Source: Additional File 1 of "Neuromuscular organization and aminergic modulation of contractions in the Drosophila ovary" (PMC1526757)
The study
The authors describe the muscle layers and nerve supply of the tract, and use video microscopy of dissected tracts to measure movement and test the amines octopamine and tyramine.

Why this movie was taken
It is part of the basic recording from a tract of a 7-day-old female, removed from the body and central nervous system and placed in HL-3 saline on a slide. No drug is mentioned; genotype is not stated for this movie (wild type in the study is Canton-S). Single panel, transmitted light, no fluorescent marker. The caption names one ovary, ovarioles (the egg-forming tubes within it), oviduct and spermatheca; the peritoneal sheath is the muscle mesh around the ovary. The ovary bases and uterus rest on the slide; spermatheca and oviducts are free in the saline. Filmed at 15 frames/s, resampled to a stated 1.5 frames/s. The caption says 25 s, but 26 frames at that rate is about 17 s, so timing is uncertain. No clock or scale bar; about 1.7 µm per pixel if the paper's other calibration applies.

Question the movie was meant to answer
What movement, if any, does each part of the isolated tract show, and how does it compare between parts?

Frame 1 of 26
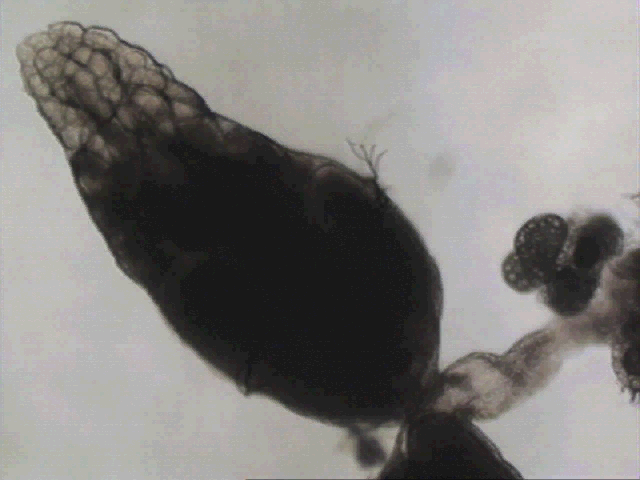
The ovary is a bundle of ovarioles, each moving egg chambers from the young tip toward the oviduct as they mature. Here the tip is translucent, with small, young chambers outlined, while the base is opaque, as expected where yolk-rich late oocytes and probably finished eggs accumulate. Part of what is probably the second ovary lies beside the junction with the oviduct. The oviduct transmits light and holds no obvious egg, so no egg appears to be in transit. Near its far end sits a cluster of dark rounded bodies that probably includes the spermathecae, the sperm stores, with vesicle-filled cells that may be fat body.

In the fly, a muscle mesh, the peritoneal sheath, wraps the whole ovary, a separate muscle sheath wraps each ovariole, and circular muscle encloses the oviduct. Their coordinated activity helps deliver eggs at ovulation, and octopamine-releasing neurons from the abdominal ganglion modulate it. With the central nervous system removed, any contraction must arise in the muscle itself or from severed nerve endings. The recording therefore tests which parts remain active without central commands.

The tract looks intact. The oviduct's bulge and narrower stretch could reflect uneven muscle tone or simply folding; one frame cannot show whether anything is contracting.

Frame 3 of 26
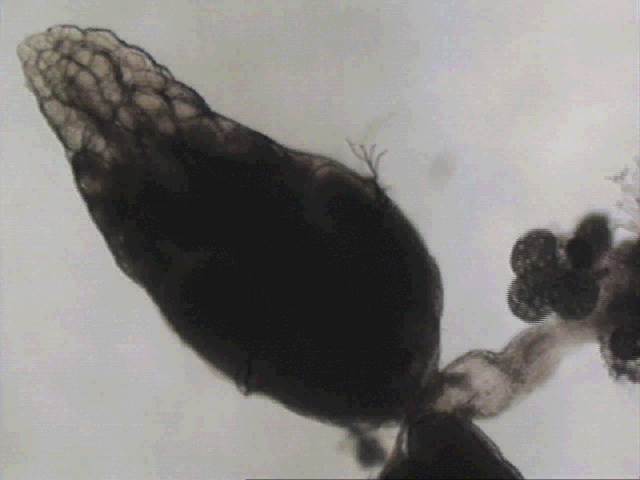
The muscle of the isolated tract is active without central commands, at both ends. At the ovary's young end, the outline begins to draw inward within the first sampling step. By the next, the chambers have crowded together and the tip has drawn back toward the base, its outline moving in by about 5–7 µm if the scale applies. That suggests shortening of the peritoneal sheath, perhaps with ovariole muscle. The egg-filled base stays still, perhaps because it is stiffer and rests on the slide.

The far end of the oviduct moves a step later but much further. After almost no change at first, the cluster there turned and dropped toward the oviduct within a single sampling step, while tissue beyond it shifted the opposite way and a branched strand, probably a trachea, came into view. A brief contraction of the distal oviduct or the adjoining uterus probably pulled and twisted them. The cluster floats free, so it may be carried passively, and this movement does not show that the spermathecae themselves contract. Handling or fluid flow is less likely because the ovary base did not move and the proximal oviduct rose by only a few micrometres. The oviduct bulge persisted, with no travelling constriction, so peristalsis is not yet evident.

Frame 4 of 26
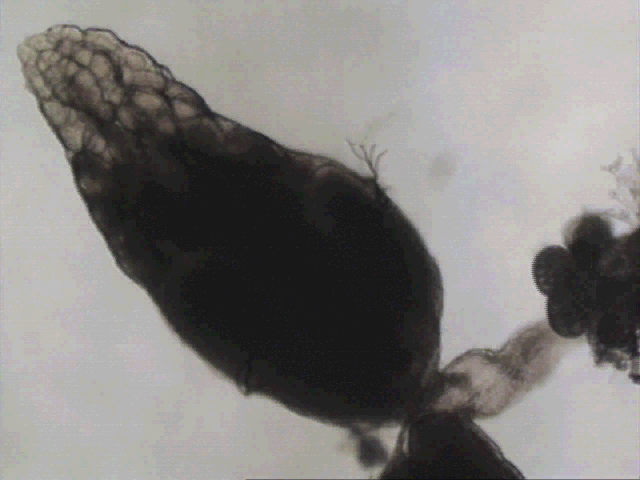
The far end of the tract is still active, and its movement has turned into a gathering and twisting. The dark rounded bodies swung back away from the ovary and packed against the tissue at the oviduct's far end, while that tissue and the branched, probably tracheal, strand shifted the other way, toward the ovary. The bodies' jagged edges show they were still moving as the image was taken. Opposing shifts fit local shortening or twisting of muscle in the distal oviduct or adjoining uterus better than a uniform drift of the saline. The bodies are probably being carried, since no squeeze within any one of them can be made out.

The proximal oviduct kept its bulge and neck, though the neck is now lifted about 8 µm from its starting position if the scale applies; less of its distal stretch is visible, but the cluster now covers it, so shortening there is unproven. The ovary tip stays drawn back where it was a step earlier, as if its sheath is holding a contraction. Shortening of the tip therefore overlaps the distal twisting, and one interval cannot tell whether the two are linked or merely coincide.

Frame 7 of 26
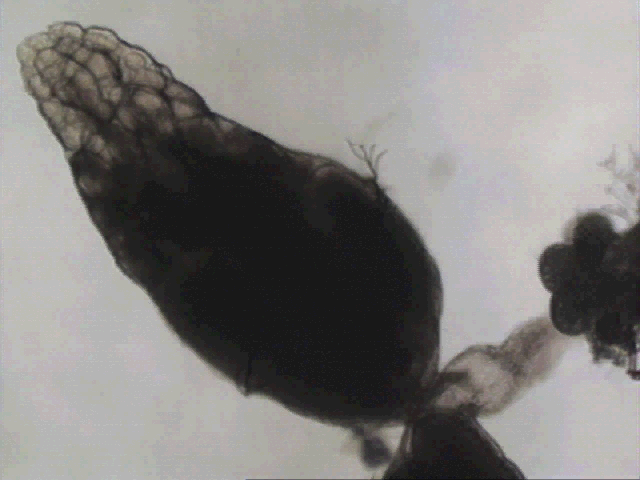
The muscle around the ovary's young end now appears to relax. The tip, which had drawn back and held, lengthens again away from the base, and the young chambers spread into larger, longer outlines. Most of this rearrangement happens within one sampling step, while the opaque base barely moves. Shortening followed by recovery suggests a contraction cycle in the peritoneal sheath, perhaps with ovariole muscle, whose local slackening lets the chambers spring back. It fits poorly with the whole ovary sliding.

At the distal end, the large swings have given way to slight rocking. The dark bodies tip toward the ovary and back, then shift a little farther away, probably still carried by weak activity nearby. In the same step as the tip's release, the oviduct's neck jumps up by about 5 µm if the scale applies, and a small tag of tissue beside the second ovary jerks toward the oviduct junction. That points to a brief twitch around the ovary bases or short lateral oviducts, though nothing there can be seen to narrow. The bulge and neck persist and no constriction travels along them, so peristalsis remains unproven. Because release and twitch coincide here, a shared trigger or a mechanical pull is as possible as separate rhythms.

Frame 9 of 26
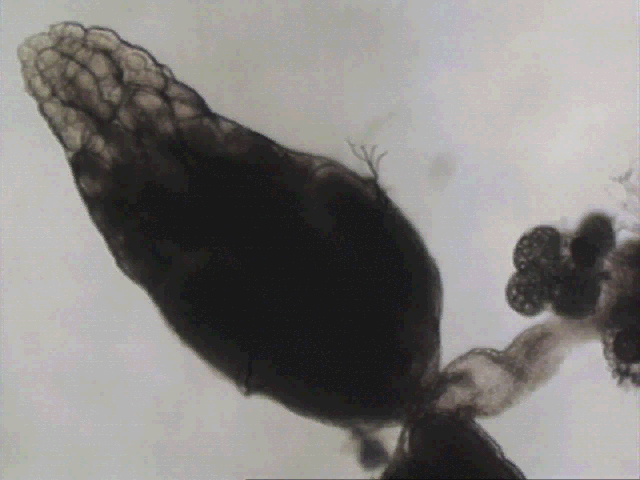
The distal tract becomes active again after its lull, and it now untwists, reversing the earlier gathering. After a slight tilt, the dark bodies swing toward the ovary and separate from the tissue beyond the oviduct within one sampling step, while that tissue and the probable trachea shift away. Such opposing movement suggests that muscle in the uterus or distal oviduct is working in bouts, though this swing could be either a new contraction or recoil as the earlier one relaxes.

The turn exposes a pale, continuous distal oviduct, so at least part of its apparent shortening was cover by the cluster. It also shows that the leading bodies are packed with clear vesicles, which fits lipid-filled fat body cells better than spermathecae; a darker, compact body behind them could be a spermatheca. All appear to be carried passively.

The oviduct keeps its bulge and neck, with no travelling constriction. The ovary tip barely changes, so its sheath has not contracted strongly alongside the distal muscle.

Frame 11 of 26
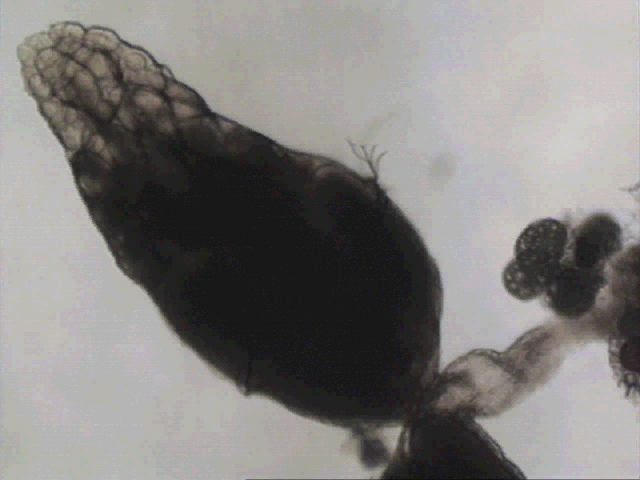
The distal tract keeps untwisting, but more slowly and in the same direction, which favours muscle relaxing and tissue recoiling over a fresh contraction. That remains a guess, since a slow sustained pull could look the same. The vesicle-filled bodies, probably fat body, swing up and away from the oviduct, while the lower dark body barely shifts, as though the cluster were pivoting near its attachment. The darker, compact body, possibly a spermatheca, edges the other way, widening the gap between them. Each body keeps its outline, so they still appear to be passengers.

The tissue beyond the oviduct moves a little farther from the ovary, probably because the uterus or distal oviduct is slackening or turning. The oviduct's bulge and neck stay in place, with no travelling constriction. The ovary's young chambers hold their arrangement, so its sheath is between visible contractions while the distal tract settles, consistent with separate rhythms.

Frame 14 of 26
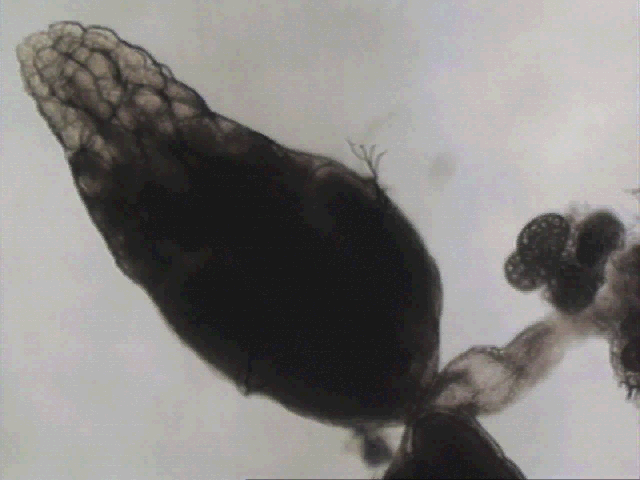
The distal tract has mostly settled, then the proximal oviduct twitches. For most of this interval the vesicle-filled bodies, oviduct and adjoining tissue only creep, as expected if the earlier untwisting was relaxation that had nearly run its course. In the last sampling step, the oviduct's neck and distal stretch jump up by about 7 µm if the scale applies, the bulge and attached cluster rise by 4–5 µm, and jagged edges on the bodies show they were moving as the image was taken. In that same step the tag of tissue beside the second ovary jerks about 5 µm toward the oviduct junction.

This repeats the combination seen when the ovary tip released earlier, so it is probably a recurring twitch of muscle around the ovary bases, the lateral oviducts or the oviduct wall, which tugs the free oviduct as a unit. A gentle current in the saline is a weaker explanation, since it would have to lift the oviduct and drag the tag a different way at once, but it is not excluded. The oviduct rises without narrowing and its bulge and neck keep their relative positions, so the lift is not a travelling squeeze.

The main ovary's young chambers keep their arrangement, so its sheath shows no new contraction, and the whole preparation is not drifting.

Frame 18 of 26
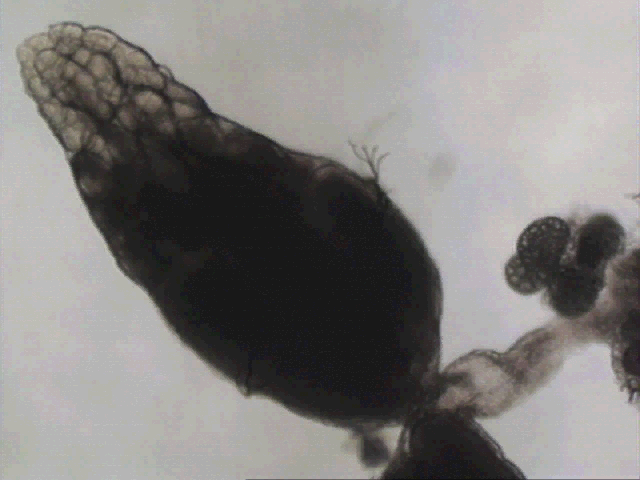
The proximal oviduct twitches once more and then falls quiet. After sinking back within one sampling step, the oviduct's bulge and the attached bodies rise again at about half the earlier height, and the tag beside the second ovary again jerks about 5 µm toward the oviduct junction if the scale applies. One step later all have dropped back. Each rise lasts a single sample, and two come about 1.3 s apart at the stated rate, so the muscle around the ovary bases or oviduct probably produced a short run of brief twitches; passive bobbing in the saline explains the tag's repeated jerk less well. At this sampling rate, other fast twitches could be missed and their true rhythm cannot be read.

The bulge and neck persist without a travelling constriction, so they probably reflect folding or steady tone, not a passing contraction wave. The ovary's young chambers keep essentially the same arrangement; the ovary shifts toward the oviduct by no more than a micrometre or two, too little to call a sheath contraction. The oviduct can therefore twitch while the ovary's young end does not visibly shorten.

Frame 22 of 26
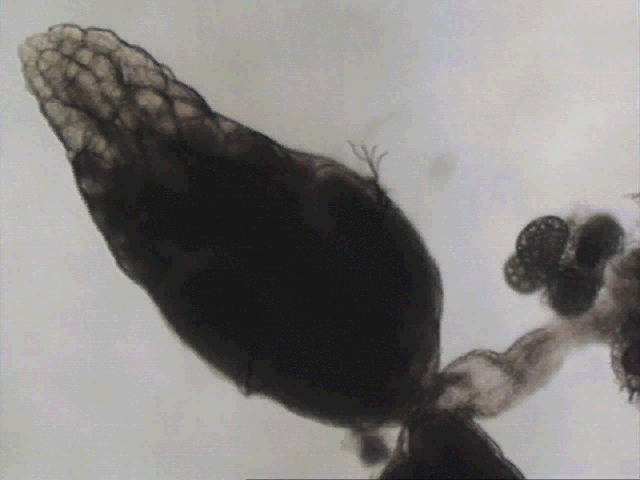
The ovary's young end becomes active again while the distal tract stays quiet. Midway through the interval the tip draws back toward the base over two sampling steps, and several chambers just behind it become more compact and closely packed. The tip retreats about 5–6 µm if the scale applies, at least as far as in the first contraction, then gives back roughly a third to a half of that by the end. This is probably a second shortening of the peritoneal sheath, perhaps with ovariole muscle, that has only partly relaxed. The opaque base shifts with it by only a micrometre or two at the peak, which argues against the whole ovary sliding as the main cause, though a slight tilt of the flexible tip could contribute.

The oviduct keeps its bulge and neck and sags by only about 2 µm, and the vesicle-filled bodies shift hardly at all, so the twitches seen earlier have stopped. With the ovary shortening while the oviduct is nearly still, this interval again favours locally generated activity over a single shared rhythm, but it cannot separate muscle from severed nerve endings as the source.

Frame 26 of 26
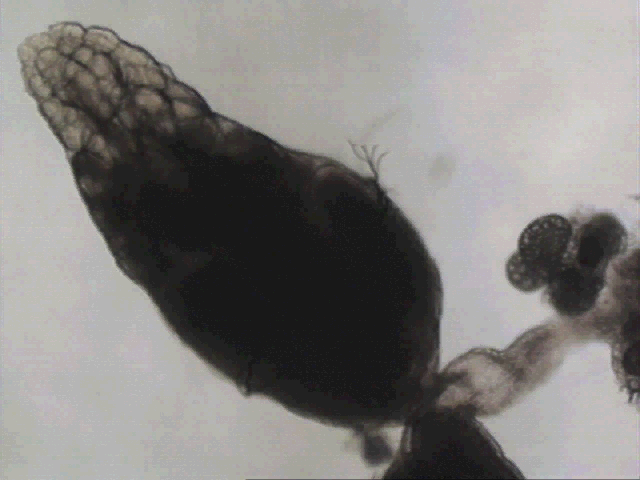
The ovary makes its largest movement of the recording in this interval, then lets go. Over two sampling steps the young end draws back further, to about 8 µm from its starting position if the scale applies, and this time the opaque base moves too, by roughly 2–4 µm toward the oviduct. By the next step most of it has reversed. The tip travels farther than the base, so part of this is shortening of the young end, probably by the peritoneal sheath, and part is the whole ovary being pulled or slipping on the slide. At the peak, the neck of the oviduct lifts and the tag beside the second ovary jerks toward the junction, so a pull from muscle around the ovary bases may join in; a small nudge of the preparation could also add to it. In the final step the oviduct and vesicle-filled bodies rise by a few micrometres and the tag jerks again, the same brief twitch as before, while the young end eases almost to rest.

Across the movie, the ovary's young end shows two or three bouts of shortening and recovery, the distal tract twists and untwists in one larger bout, and the proximal oviduct is lifted by at least five brief twitches. The oviduct is displaced without visible peristalsis, and the spermathecae show no contraction that can be distinguished. Muscle or severed nerve endings can therefore drive intermittent movement without central commands. The regions sometimes move apart and sometimes together, so neither independence nor coupling is established.

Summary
Ovarioles mature egg chambers from the young tip toward the oviduct. The peritoneal sheath and ovariole muscle surround them, and oviduct and uterine muscle help move eggs onward. Without central commands, this tract still moved intermittently. Times assume 1.5 frames/s and would be about half as long again if the clip lasts 25 s; distances assume 1.7 µm per pixel.

From about 0.7 s (frame 2) to 1.3 s (frame 3), the ovary's young chambers crowded together and its tip drew back, probably through sheath or ovariole muscle shortening. By 1.3–2 s (frames 3–4), the distal tract twisted and its attached bodies packed over the oviduct. The ovary tip re-extended by about 4 s (frame 7). The distal tract untwisted by about 5–7 s (frames 9–11), nearly regaining its starting posture, which favours contraction and recoil over drift. Brief one-sample lifts of the proximal oviduct came at about 4, 9, 10, 15 and 17 s (frames 7, 14, 16, 24 and 26). The tip shortened again by about 13 s (frame 21), partly relaxed, then shortened most at about 15 s (frame 24), when the whole ovary also shifted toward the oviduct, and mostly recovered one step later. No egg was seen passing.

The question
The movie answers partly. The ovary's young end shows repeated shortening and recovery, by about 5–8 µm. Its opaque base stays nearly still in the first cycle but moves a few micrometres at frame 24. Movement within a single ovariole cannot be separated from movement of the sheath. The oviduct is lifted repeatedly and partly hidden, but shows no visible narrowing or peristalsis. The largest movement is at the distal tract (frames 3–4 and 8–11), probably powered by uterine or distal oviduct muscle. The spermatheca cannot be identified securely and seems only to be carried. Contact with the slide, free-floating parts and sparse sampling prevent fair comparison of strength or reliable rates. In other work, excised ovaries also contract before any drug is added (PMC5791332), which fits what is seen here.

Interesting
1. The regions were sometimes linked in time and sometimes not. The tip and distal tract began within one sampling step of each other; an oviduct lift coincided with the tip's release (frame 7) and with the largest ovary movement (frame 24). Yet lifts also came without tip shortening (frames 14 and 16), and the tip shortened without a lift (frames 20–21). Partly independent pacemakers that pull on one another mechanically would fit, as would chance. Confidence in the timing is moderate, and in coupling low. Long, full-rate recordings before and after cutting the oviduct, with muscle calcium imaging, would test this.

2. Clear shortening was strongest at the young end; the base moved little, and then mostly as a shift toward the oviduct. Large, yolk-rich oocytes may stiffen the base, or its sheath may be less active; contact with the slide could also restrain it. Confidence in the pattern is fairly high, and in its cause low. Sheath calcium imaging in suspended ovaries with few or many mature eggs could separate these.

3. The oviduct's lifts came with a jerk of the tissue tag beside the second ovary, while its bulge and neck persisted. Twitches of the lateral oviducts or ovary bases could cause this; others recognise lateral oviduct contraction by the ovaries drawing together and the oviduct itself contracting (PMC11327148), and neither is clear here. The lasting neck may be steady tone or a simple fold. Confidence in the recurring lifts is high, and in their source low. Full-rate recording with labelled muscle would locate the twitch, and calcium-free saline should relax active tone but leave a fold.

